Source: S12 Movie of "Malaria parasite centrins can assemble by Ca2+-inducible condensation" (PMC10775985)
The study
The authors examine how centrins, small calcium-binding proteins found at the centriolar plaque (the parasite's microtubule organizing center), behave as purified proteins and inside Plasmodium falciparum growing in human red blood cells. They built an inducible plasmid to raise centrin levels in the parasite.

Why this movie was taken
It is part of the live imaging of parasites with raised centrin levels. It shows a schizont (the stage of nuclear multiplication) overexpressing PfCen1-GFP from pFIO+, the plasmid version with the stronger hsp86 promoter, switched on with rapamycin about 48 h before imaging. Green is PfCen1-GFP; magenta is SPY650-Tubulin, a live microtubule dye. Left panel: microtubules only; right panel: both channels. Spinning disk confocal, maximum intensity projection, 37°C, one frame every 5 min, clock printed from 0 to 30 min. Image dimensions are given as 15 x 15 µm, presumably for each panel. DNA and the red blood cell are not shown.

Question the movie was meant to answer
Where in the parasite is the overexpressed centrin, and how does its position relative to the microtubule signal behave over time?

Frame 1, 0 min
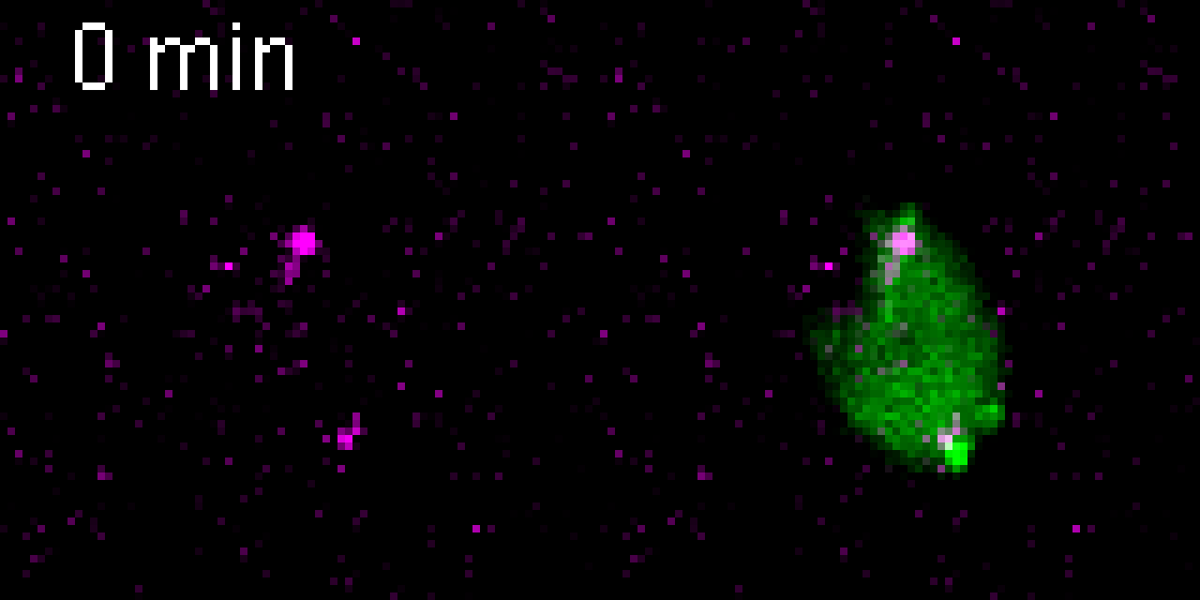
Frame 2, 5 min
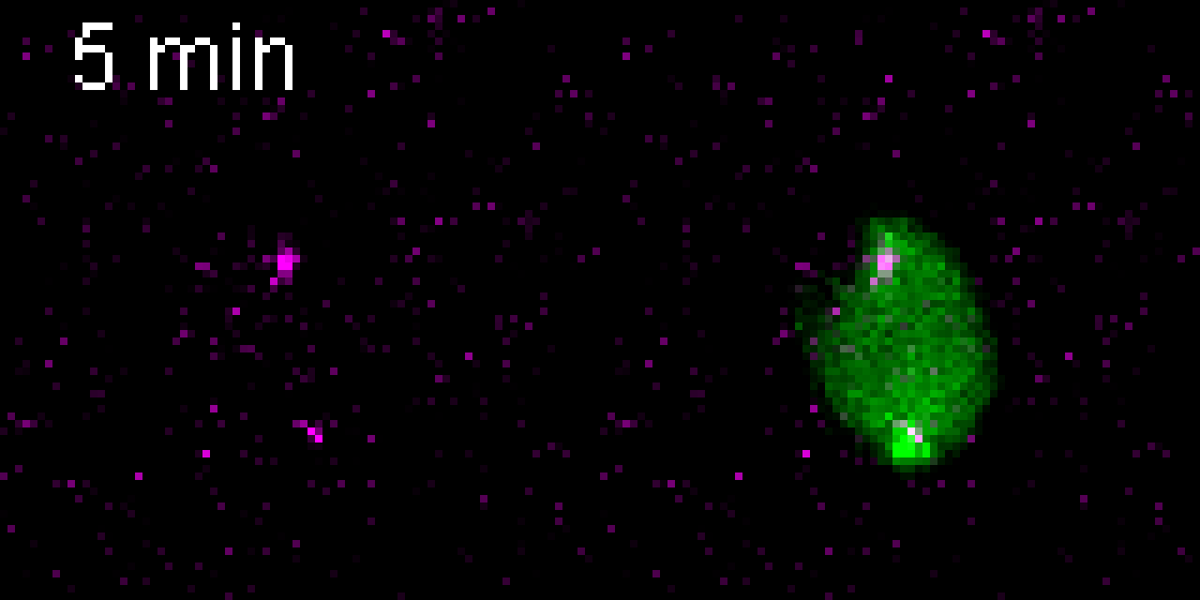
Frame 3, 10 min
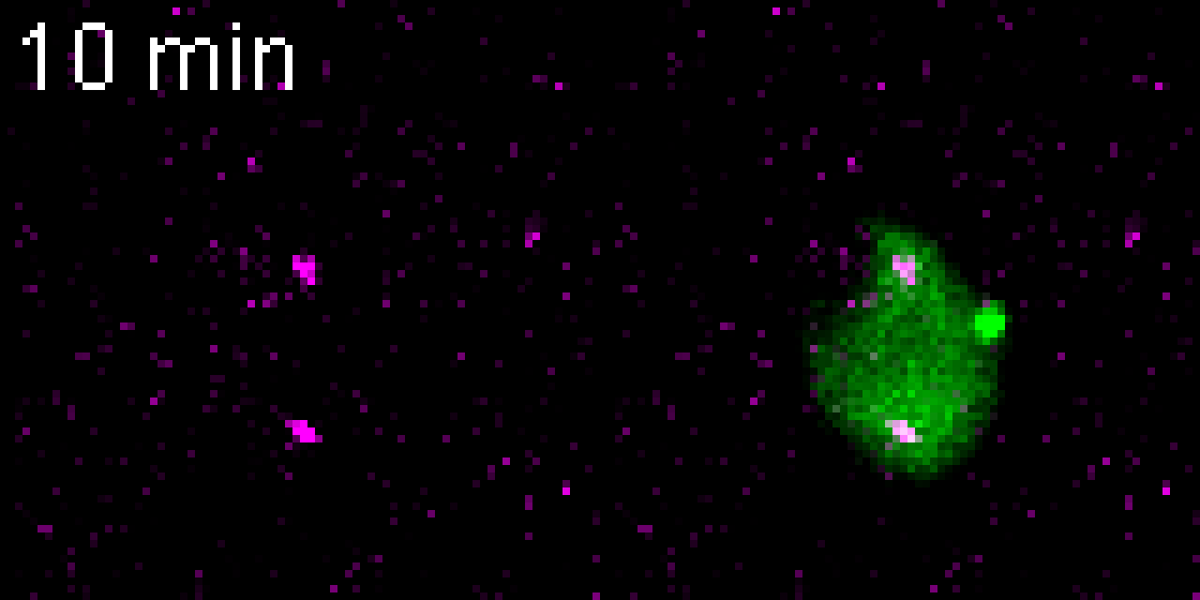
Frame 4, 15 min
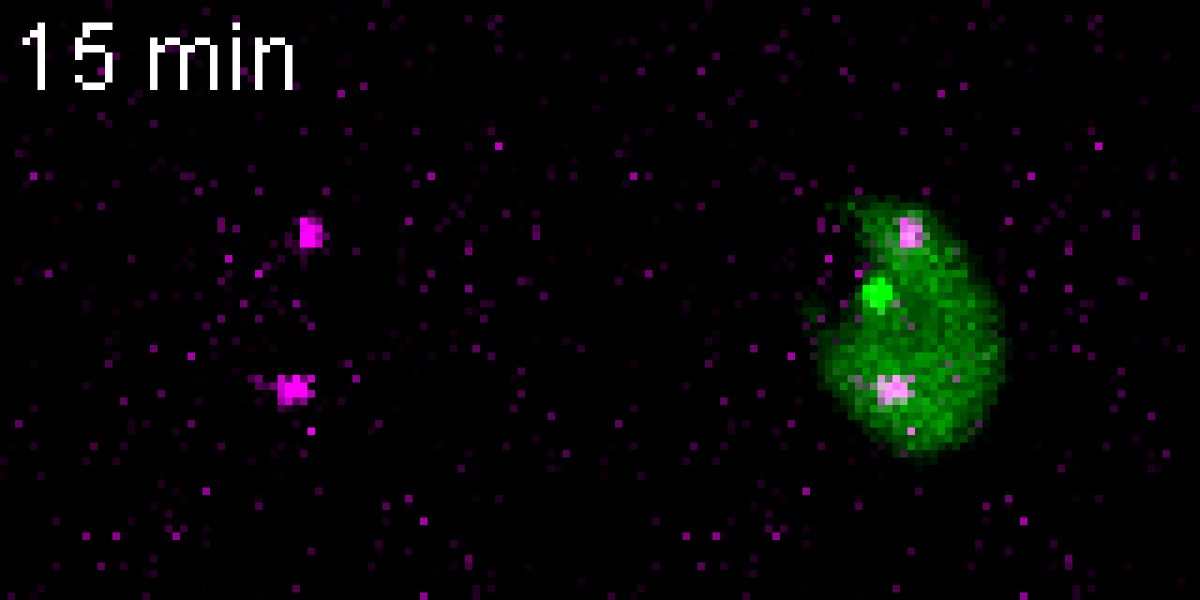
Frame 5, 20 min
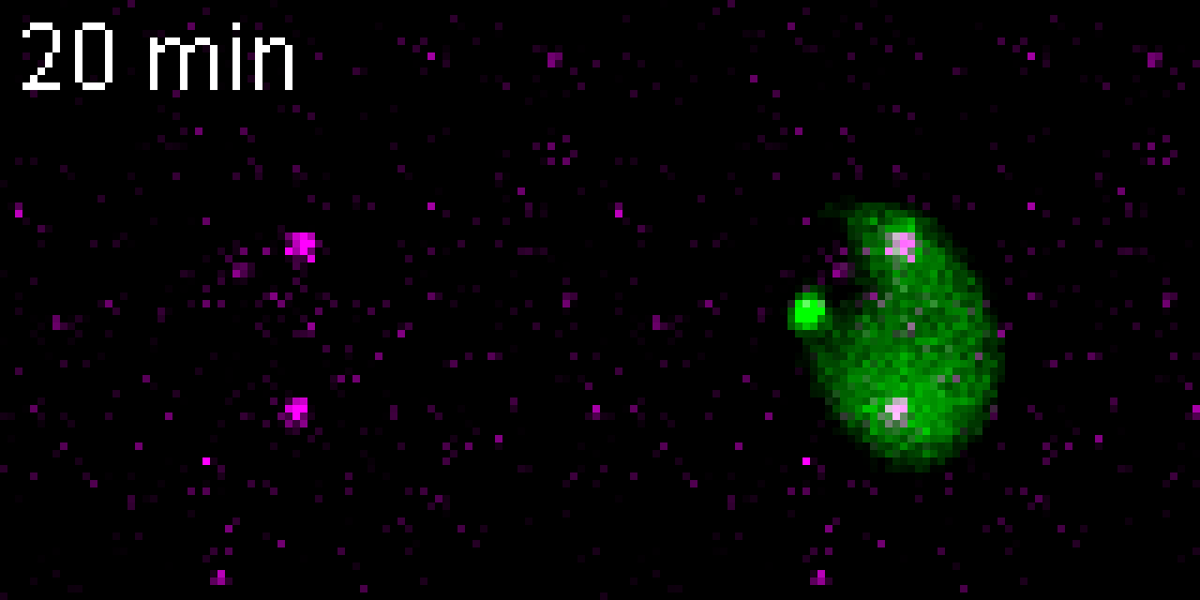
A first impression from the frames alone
The assembly parts from a microtubule focus, leaving the microtubules in place and no visible centrin remnant. The frames show the accumulation touching the polar microtubule focus at 0 and 5 min, and a similar body about 3.5 µm away at 10 min, while the microtubule focus remains with no distinct centrin spot. If the contact was physical, it was weak or reversible, and surplus centrin can come off a microtubule site without dismantling it. If it was only projection overlap, the initial apparent plaque association is a warning for snapshots: a fixed-cell image at 0 or 5 min would have been scored as a centriolar plaque. Dissolution followed by reassembly is not excluded at 5 min sampling.

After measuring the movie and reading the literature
Excess centrin droplet leaves a spindle pole
In one malaria parasite making too much centrin, a bright centrin blob sits on a microtubule focus for two frames and a similar blob is then seen 3.5 micrometres away while the microtubules stay, a detachment that the authors already report from this same movie.

Three tests that the claim needs cannot be run on this movie: whether the body before and after is the same, whether contact was real in depth, and whether a plaque marker stays behind. What follows is one event in one cell, plus one similar event in one other cell.

The parasite makes far more centrin than normal (about 18 to 1), and the surplus gathers in bright bodies. Here a body lies 0.35 and 0.23 µm from the lower microtubule focus at 0 and 5 min, and a similar one lies 3.5 µm away at 10 min. The microtubule focus moves only 0.3 µm in that step and is present in 7 of 7 frames. Accidental contact is 1-4% per frame, even if the body is confined to the rim where it always projects. Real association is therefore the better reading, but not proven. The shared motion from 0 to 5 min largely disappears once cell movement is removed.

The claim of no remnant needs narrowing to no bright remnant. A weak green excess stays at the lower focus at 10-20 min (36 against 9 ± 6.5 at matched depth). At 25-30 min it no longer differs from the rest of the cell (p 0.26), while the upper focus keeps its own. So a short-lived remnant is seen and a lasting one is not supported. Faint spots would often be missed in one frame.

Replacement remains open. A fainter dot on the flank at 0 min is nearer to the later position (2.2 against 3.6 µm), foci in S11 vanish and return within minutes, and saturation prevents a mass balance. Against it, the 5-min polar body has a second peak, as if the dot had joined it.

In S11, one two-frame contact followed by separation was found among 10 contacts before frame 150 (0.61, 0.69, then 2.14 µm). But 0 of 67 early focus-frames and 2 of 251 middle ones touch a microtubule focus, against 8.9 expected for the latter. In that cell, pole contact is not the usual state.

The paper already states the result: ECCAs form at the plaque 'before detaching', with this movie cited, and the legend names detachment from the spindle; the reply to reviewers says they 'rip-off'. Microtubules staying behind fits centrin outside and spindle inside the nucleus (PMC8473725). Figures 5 and 7 and S7-S11 were opened and none plots detachment. What is left is measurement detail, so interest is low.

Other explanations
1) Replacement, about 20%: the polar body dissolves or leaves the z-range and the flank dot grows into the 10-min body. For: the dot is nearer (2.2 against 3.6 µm); foci vanish and return within 5-10 min in S11 frames 71-74. Against: no separate flank dot is obvious at 5 min, and the 5-min polar body has a second peak 0.68 µm from its core, as if the dot had joined it.
2) Projection overlap of a wandering rim body, about 17%. For: 2-4 µm steps are common; shared motion is largely cell motion; S11 contacts at or below chance before frame 150. Against: 1-4% per-frame chance.
3) Display or registration artefact, about 3%. Left and right magenta panels are identical, no bleed. Channels were taken in sequence, so small offsets are possible, but not 3.5 µm.

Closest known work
PMC10775985 (source, opened): same movie, same claim. Left as new: only the distance, chance and remnant measurements.
PMC8473725 (opened, passages), nearest other paper: live PfCentrin1-GFP with tubulin dye; the focus appears near the MT signal and duplicates, centrin being outside the nucleus and microtubules inside. No detachment in the passages read.
PMC10180636 (opened, passages): centrin partner PfSlp at the plaque; no detachment in the passages read.
PMC3698172 (search abstract only): excess centrin foci in human cells after CDC25B overexpression.
PMC7870141 (search abstract only): supernumerary centrin assemblies without TRIM37, a de novo route.

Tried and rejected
Mass balance of the body across the parting: display saturated. Single-frame remnant test: too weak below about 60 grey levels, so pooled and then depth-matched. Joint motion as proof of tethering: rejected after rigid-motion correction. First grid guess of 70 px replaced by 78. S11 area statistic: below chance before frame 150, above it later where crowding blocks tracking. A loose focus detector lost the S11 body in frames 121-124; those frames were read by eye.

